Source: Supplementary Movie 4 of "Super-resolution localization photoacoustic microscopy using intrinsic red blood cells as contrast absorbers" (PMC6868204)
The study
The authors build a fast photoacoustic microscope with a galvanometer scanner whose mirror works in water, and test it on blood vessels of living mice and a human finger. Pulsed 532 nm laser light is absorbed by tissue, and the ultrasound this produces is detected.

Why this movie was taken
To use the imaging speed to monitor hemodynamics in the ear of a living, isoflurane-anaesthetised normal female Balb/c mouse. No dye or label is given; the contrast comes from light absorption by red blood cells. Single panel: each frame is a maximum amplitude projection of a volume, so depth is flattened. The colours (black, red, yellow, white) appear to run from low to high signal; no colour bar is visible. Volumes were taken at 5 per second for 20 s; the printed clock runs from 0.2 to 19.8 s, about 0.4 s per frame in this file. Images were cropped to about 890 × 420 µm and aligned to reduce motion artifacts. No scale bar is visible.

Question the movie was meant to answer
Does the photoacoustic signal in the ear vessels change over time, and if so, where and how?

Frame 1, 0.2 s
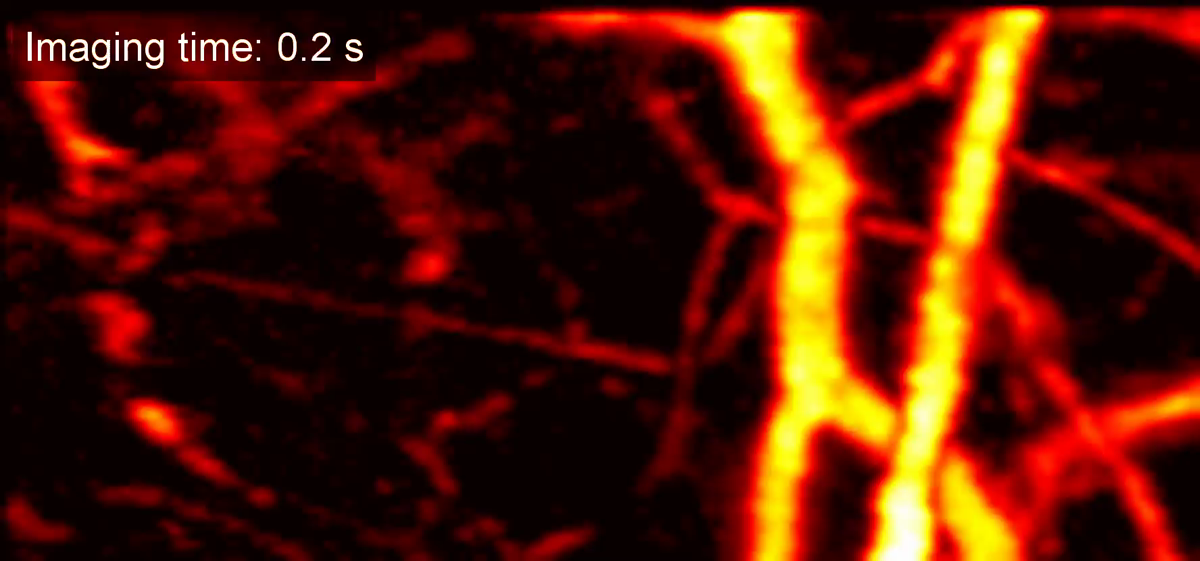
The mouse ear is a thin sheet of skin fed by arterioles and drained by venules, with capillaries between them where red cells deliver oxygen. Hemoglobin packed in those red cells absorbs the 532 nm pulses and makes the signal. Oxygenated and deoxygenated hemoglobin absorb similarly at this wavelength, so the signal mainly reports how many red cells occupy a spot, not how much oxygen they carry. Plasma and vessel walls contribute little.

At the start, two trunk vessels, roughly 40 to 50 µm wide by the stated field size, are filled continuously with red cells along their visible length. They are probably a paired arteriole and venule, the wider, forking one perhaps the venule, but a single frame without flow direction cannot settle this. One of its branches crosses the straighter trunk, and in a depth-flattened projection that need not be a junction.

Thinner side vessels carry less signal. Farther from the trunks, the small vessels appear as faint threads and separate bright patches. Red cells may be unevenly distributed there, with plasma gaps between clusters, although vessels dipping out of focus would look similar.

The repeated volumes test whether red-cell content stays steady or fluctuates, and in which vessels. Capillary flow is often intermittent in other tissues, so the patchy segments are the ones to watch.

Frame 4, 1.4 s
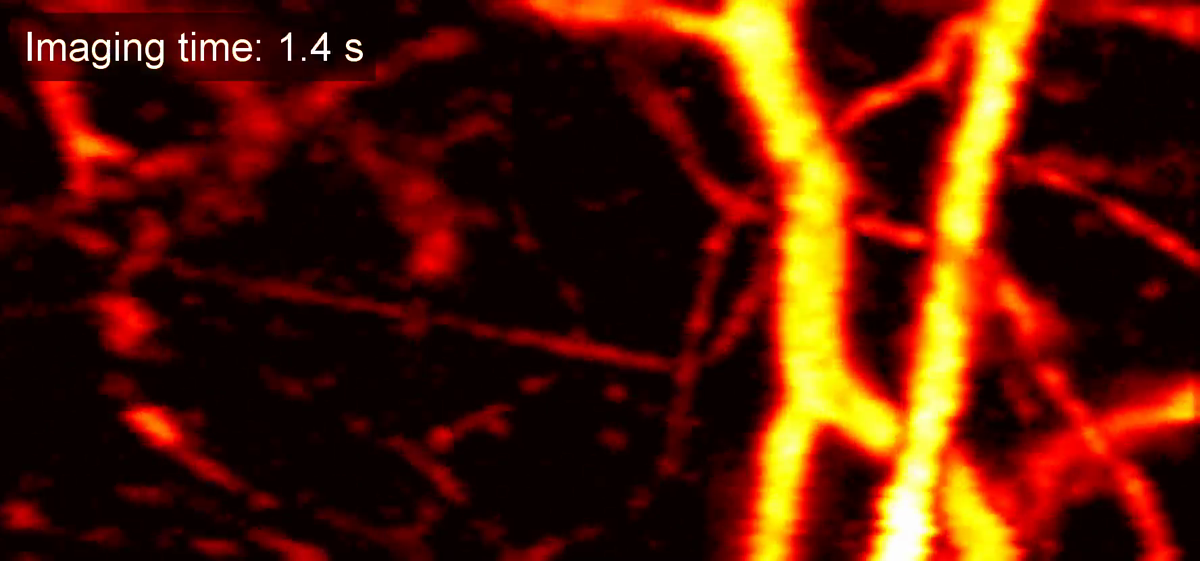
Red cells probably pass through the smallest vessels in uneven trains, so the content of these vessels changes within a second while the trunks stay full. Beside the forking trunk, the lower part of a thin descending capillary breaks up by 0.6 s, is almost empty at 1.0 s, and partly refills by 1.4 s. Far from the trunks, a short thread also thins to fragments and then regains a patch of red cells. Next to it, a curved segment that ended in a gap at 0.2 s joins the bright patch below it from 0.6 s onward, so that patch is probably part of a continuous vessel.

In the mouse ear dermis, capillary red cells were measured below 0.1 mm/s and arteriolar ones above it [PMC6048163]. Even at such speeds cells can move tens of micrometres between these 0.4 s samples, so a given spot may hold different cells in each frame and flow direction cannot yet be read. These signals are weak, so noise or slight focus shifts could contribute. The trunks hold many cells across their width, which averages out such gaps.

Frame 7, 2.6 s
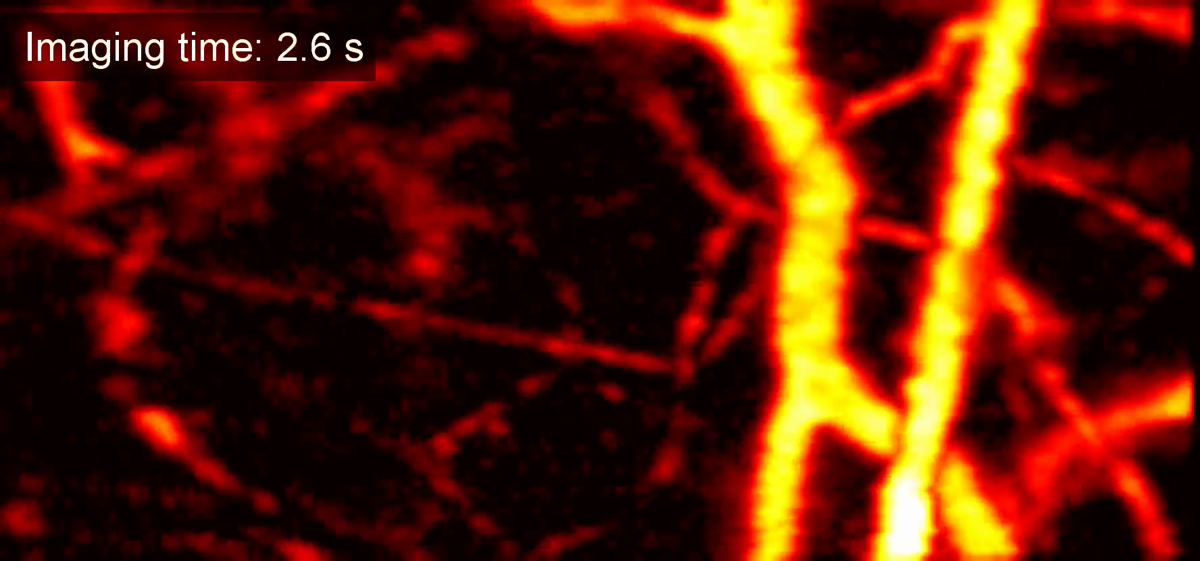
Red cells still probably travel through the capillaries in clusters separated by plasma, and the long thin capillary running from the forking trunk toward the distant patches now shows this best. It is faint at 1.8 s. At 2.2 s a short gap splits it, with a better-filled stretch on the trunk side, and by 2.6 s that filling reaches roughly 120 µm farther from the trunk. If this is one advancing train, it moves away from the trunk at about 0.3 mm/s. That is faster than the capillary speeds below 0.1 mm/s reported for mouse ear dermis and falls in the range given for arterioles there [PMC6048163]. One step cannot rule out different cells being caught in each frame, so both direction and speed stay tentative.

The descending capillary loses most of its lower part at 1.8 s, refills at 2.2 s and is broken again at 2.6 s, so its earlier emptying was not a single event. A thin branch beyond the straight trunk also gaps at 1.8 s and is continuous at 2.2 s. Both trunks stay full with no clear width change, which argues against a general loss of signal, though weak vessels remain sensitive to noise and focus.

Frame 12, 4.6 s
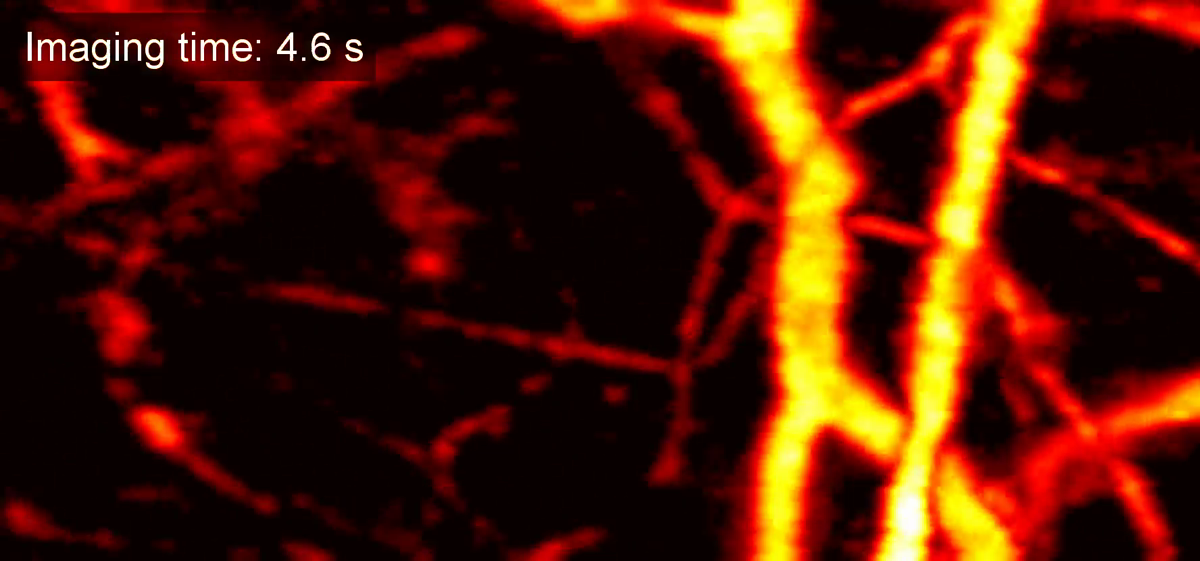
Red cells in the long thin capillary probably run away from the forking trunk, because its plasma gap takes the same step again. The gap that moved about 120 µm from 2.2 to 2.6 s lies another 120 µm or so farther out at 3.0 s, close to the distant patches and beyond a well-filled stretch. At 3.4 and 3.8 s new gaps, up to roughly 60 µm long, open nearer the trunk. By 4.2 s the trunk-side column has lengthened by about 125 µm, again about 0.3 mm/s if it is one train. From 3.0 to 3.4 s the pattern cannot be matched, and from 4.2 to 4.6 s it could be read as moving either way, because new gaps replace old ones between samples. Direction is therefore likely but not yet proven.

The descending capillary breaks up again at 3.4 and 3.8 s, then is continuous at 4.2 and 4.6 s. A thin thread near the distant patches nearly disappears at 3.0 s, returns, and is reduced to a fragment at 4.6 s, while the thick patches beside it persist. The trunks stay full, so these rapid fluctuations remain confined to the smallest vessels, probably reflecting uneven red-cell supply.

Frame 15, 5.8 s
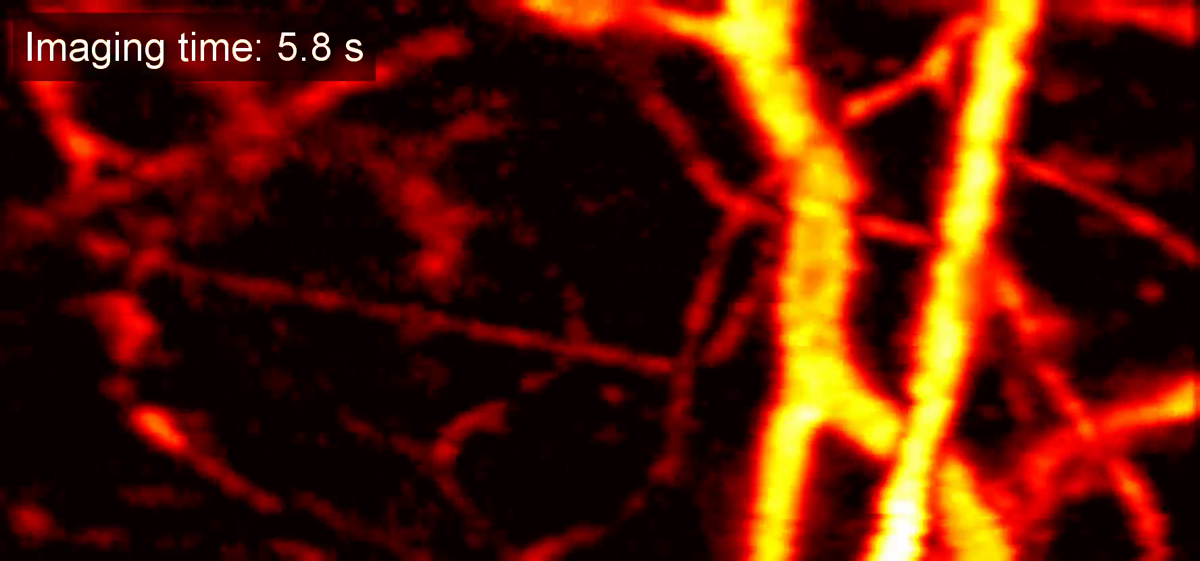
Red cells now reach the whole length of the long thin capillary, which shows where it leads. The mid-vessel gap seen at 4.6 s has closed by 5.0 s, and red-cell signal extends into the previously dark far end. Short gaps open mid-vessel at 5.4 s and are filled at 5.8 s, when the capillary runs nearly 400 µm from beside the forking trunk to the distant patches. It probably links the two, though a depth-flattened image cannot prove a junction. The 5.4 s gaps have faint counterparts about 70 µm farther from the trunk at 5.8 s, which would suit outward flow but are too weak to prove it.

The descending capillary loses red-cell signal just below its crossing with the long one at 5.0 s and refills faintly by 5.8 s, with a weak arc leading on from its lower end. Background speckle also rises at 5.8 s, so some of these faint connections may reflect sensitivity.

Both trunks remain full, but the forking trunk is no longer steady. Its middle has dimmed by about a tenth since the first 3 s, without narrowing, and a Y-shaped vessel in the far corner dims too, while the straight trunk and the trunk's own lower limb hold their signal. Fewer red cells or a local focus change could explain this. The straight trunk's pinch at 5.0 s coincides with a sideways step in the neighbouring vessel, indicating tissue motion rather than constriction.

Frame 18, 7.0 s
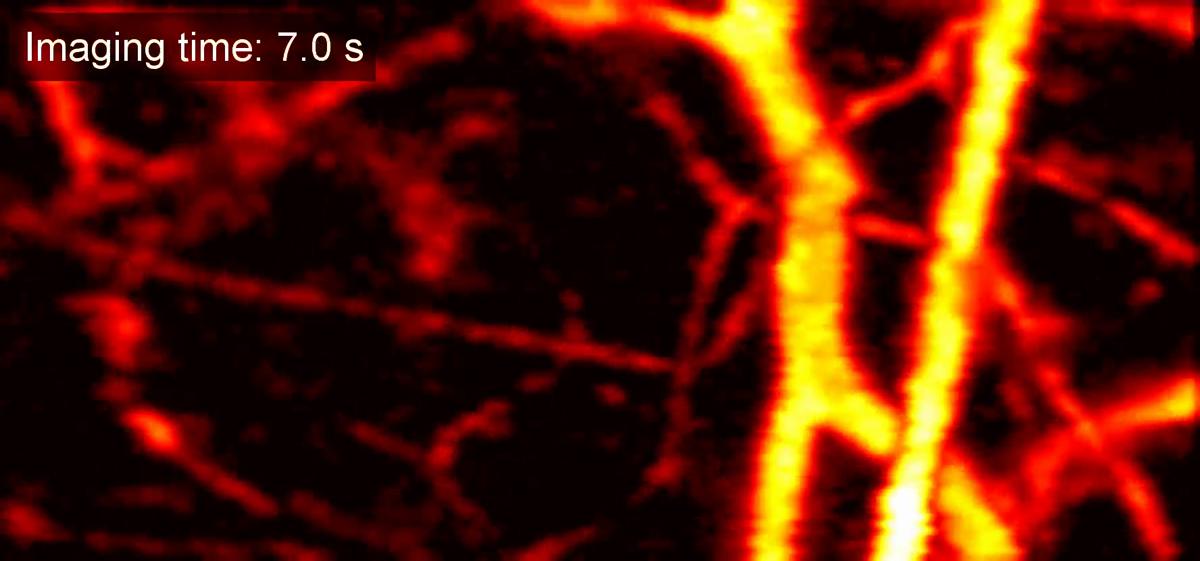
Red cells now fill what looks like one nearly straight capillary path that continues past the distant patches, so my earlier reading of the long capillary as ending there was probably too short. At 6.2 s a well-filled segment lies beyond the patches, at 6.6 s it is broken into separate clusters, and by 7.0 s it lines up with the long capillary, giving a path of about 500 µm to the field edge. The patches may join this vessel or simply lie above or below it.

Nearer the trunk, a gap of roughly 50 µm opens in the long capillary at 6.2 s and has shrunk to about 10 µm by 6.6 s. At 7.0 s only faint dips remain, one of them about 70 µm farther from the trunk. Plasma between red-cell trains could clear that fast, but one weak step does not prove the direction. The descending capillary also breaks below the crossing at 6.2 s and is faintly continuous again at 7.0 s, though the weak arc beyond it has largely faded. The trunks stay full.

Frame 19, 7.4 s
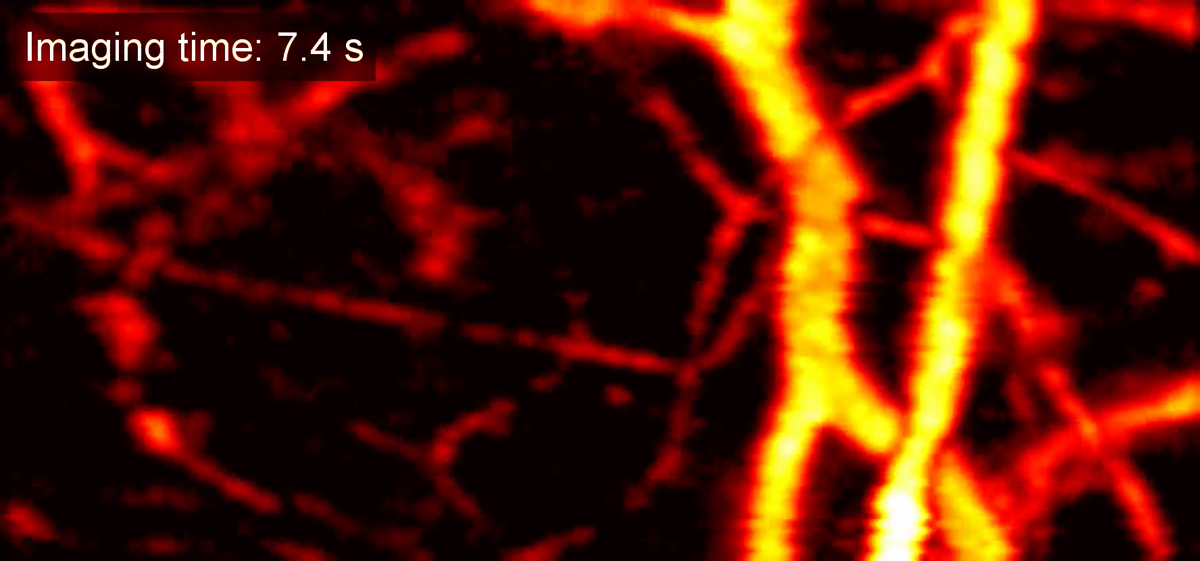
Red-cell filling in the smallest vessels shifts again, by amounts similar to earlier intervals. The long capillary, continuous at 7.0 s, now has a gap of roughly 15 to 20 µm mid-vessel, a few mouse red-cell lengths, and a narrower one about 45 µm nearer the forking trunk, with filled stretches between and on both sides. Short plasma spaces between trains would look like this. The path also looks weaker where it passes the distant patches, but the segment beyond them remains in line, which supports a single vessel continuing past them.

Other small vessels do not change in step. The descending capillary stays connected below the crossing, and the thin branch beyond the straight trunk becomes more evenly filled, while faint threads below the distant patches fade. Such mixed changes suggest local red-cell supply rather than one shared pulse, though noise could explain the faintest.

Both trunks stay full. Their uneven edges shift together partway along, suggesting tissue motion rather than constriction.

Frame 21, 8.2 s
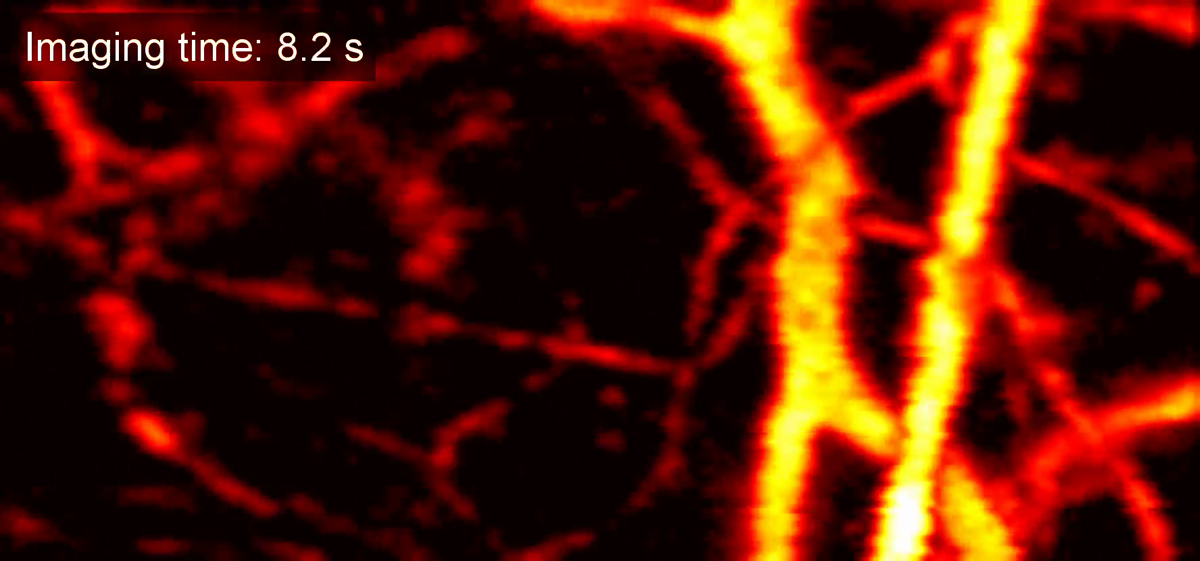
Red cells in the long capillary now appear to move away from the forking trunk in separate trains. The narrow gap that lay nearer the trunk at 7.4 s has a faint successor about 35 µm farther out at 7.8 s, and by 8.2 s a clear gap of roughly 20 µm lies about 55 µm beyond that, with a well-filled stretch on each side. If this is one plasma space, it moves at about 0.1 mm/s. The 7.8 s position is faint, so the match is not yet secure.

Past the distant patches, the segment in line with this capillary thins at 7.8 s and is broken by 8.2 s, while a short vessel just beside it gains red-cell signal. The descending capillary remains faintly connected below the crossing. These opposite changes again favour uneven local supply, although speckle limits the weakest vessels. Both trunks stay full, and the straight trunk's small sideways step fits tissue motion.

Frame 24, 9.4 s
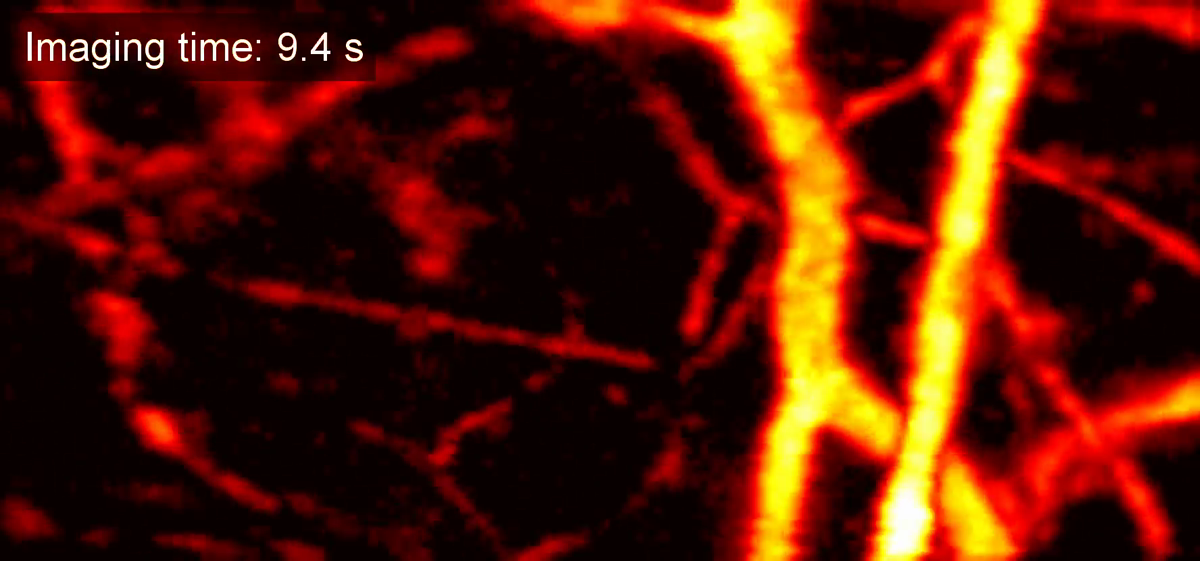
Red cells in the long capillary keep moving away from the forking trunk, now with a plasma gap that can be followed. The mid-vessel gap of 8.2 s lies about 20 µm farther out at 8.6 s and another 55 µm out at 9.0 s. By 9.4 s a gap of roughly 20 to 40 µm separates the column from the distant patches. That is about 0.1 mm/s on average, though a second small gap near the patches at 9.0 s makes the last step uncertain.

The trunk-side end empties abruptly between 9.0 and 9.4 s, where this capillary meets the descending one, leaving one nearly unbroken column about 330 µm long. The descending capillary loses signal there too, keeping its upper arm but only fragments below. A red-cell-poor stretch of plasma at a shared junction could explain this, so the "crossing" may be a real connection, though a local focus shift could mimic it.

Beyond the patches, the in-line segment that was broken at 8.2 s is continuous again. The trunks stay full, although the forking trunk's upper part and its oblique branch are dimmer by about a tenth or more, without narrowing, while the straight trunk is unchanged.

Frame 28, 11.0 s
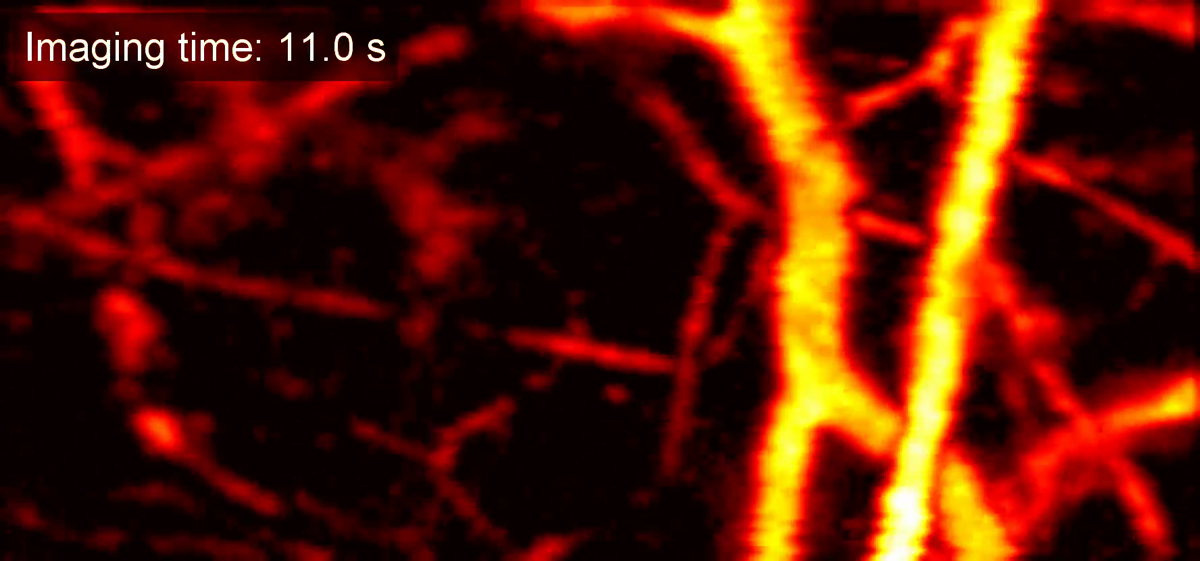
Red cells in the long capillary now show their direction plainly: away from the forking trunk. The plasma gap at the trunk-side end at 9.4 s appears farther out in every later sample. It steps roughly 40 to 45 µm per 0.4 s through 10.2 s, or about 0.1 mm/s, with a refilling column behind it. Five ordered positions make unrelated gaps very unlikely. The steps are much shorter than the 120 µm ones near 2 to 4 s, so either flow has slowed or those early steps joined different gaps.

The gap widens from about 20 µm at 9.8 s to about 90 µm at 11.0 s, because the leading cells draw ahead while the column behind slows. The cells ahead also close the break near the distant patches by 9.8 s.

The descending capillary refills downward past the crossing, about 80 µm by 11.0 s, roughly half as fast. Red cells leaving along both paths support a real branch point, probably supplied from the trunk side, which weakens my guess that the forking trunk is a venule. The arm between the crossing and this trunk fades at 11.0 s. Both trunks stay full.

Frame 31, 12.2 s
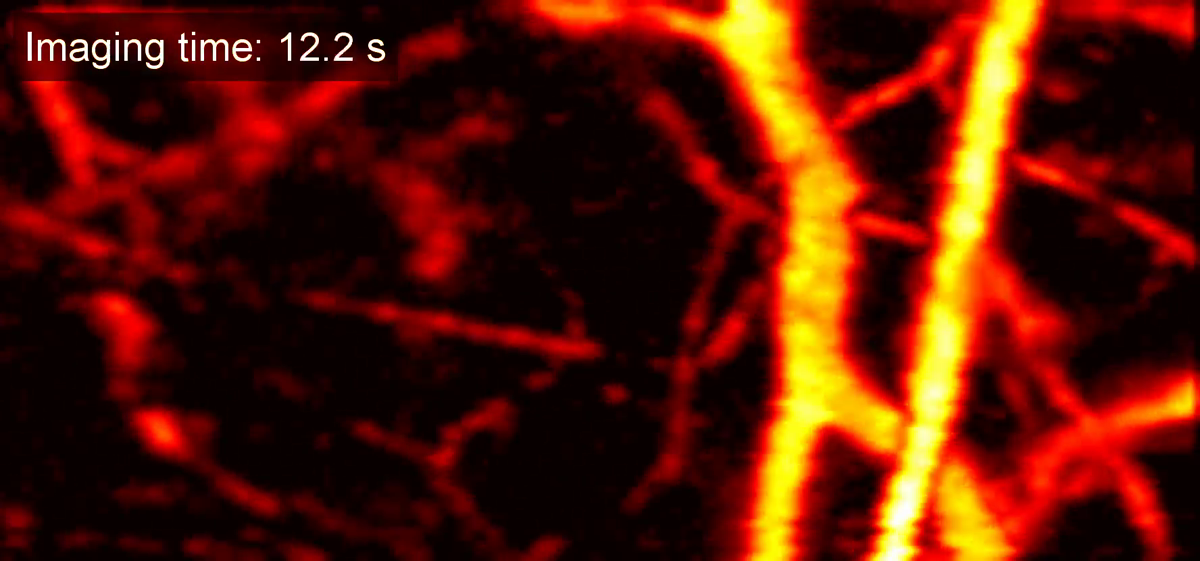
The short arm beside the trunk feeds the long capillary, because a plasma gap now passes through it into that vessel. The gap fills the arm's middle at 11.0 s, sits about 35 µm nearer the crossing at 11.4 s, lies just beyond the crossing in the long capillary at 11.8 s, and is farther out again by 12.2 s. The depth-flattened view cannot show the junction itself, but this order is hard to explain otherwise.

The column ahead is thereby cut off from its supply and keeps travelling away from the forking trunk. By 12.2 s its tail lies about 65 µm beyond the crossing. Front and tail both move about 30 to 35 µm in the last 0.4 s, a little under 0.1 mm/s, so the train of about 225 µm travels with little change in length. The cells ahead also keep receding.

Red cells refill the arm from 11.4 s, with their leading edge at or just past the crossing by 12.2 s. The descending capillary stays filled above the crossing, so it alone did not sustain the column, and its lower signal extends roughly 40 µm around a bend. Uneven red-cell entry at this junction may set the gaps. Both trunks stay full.

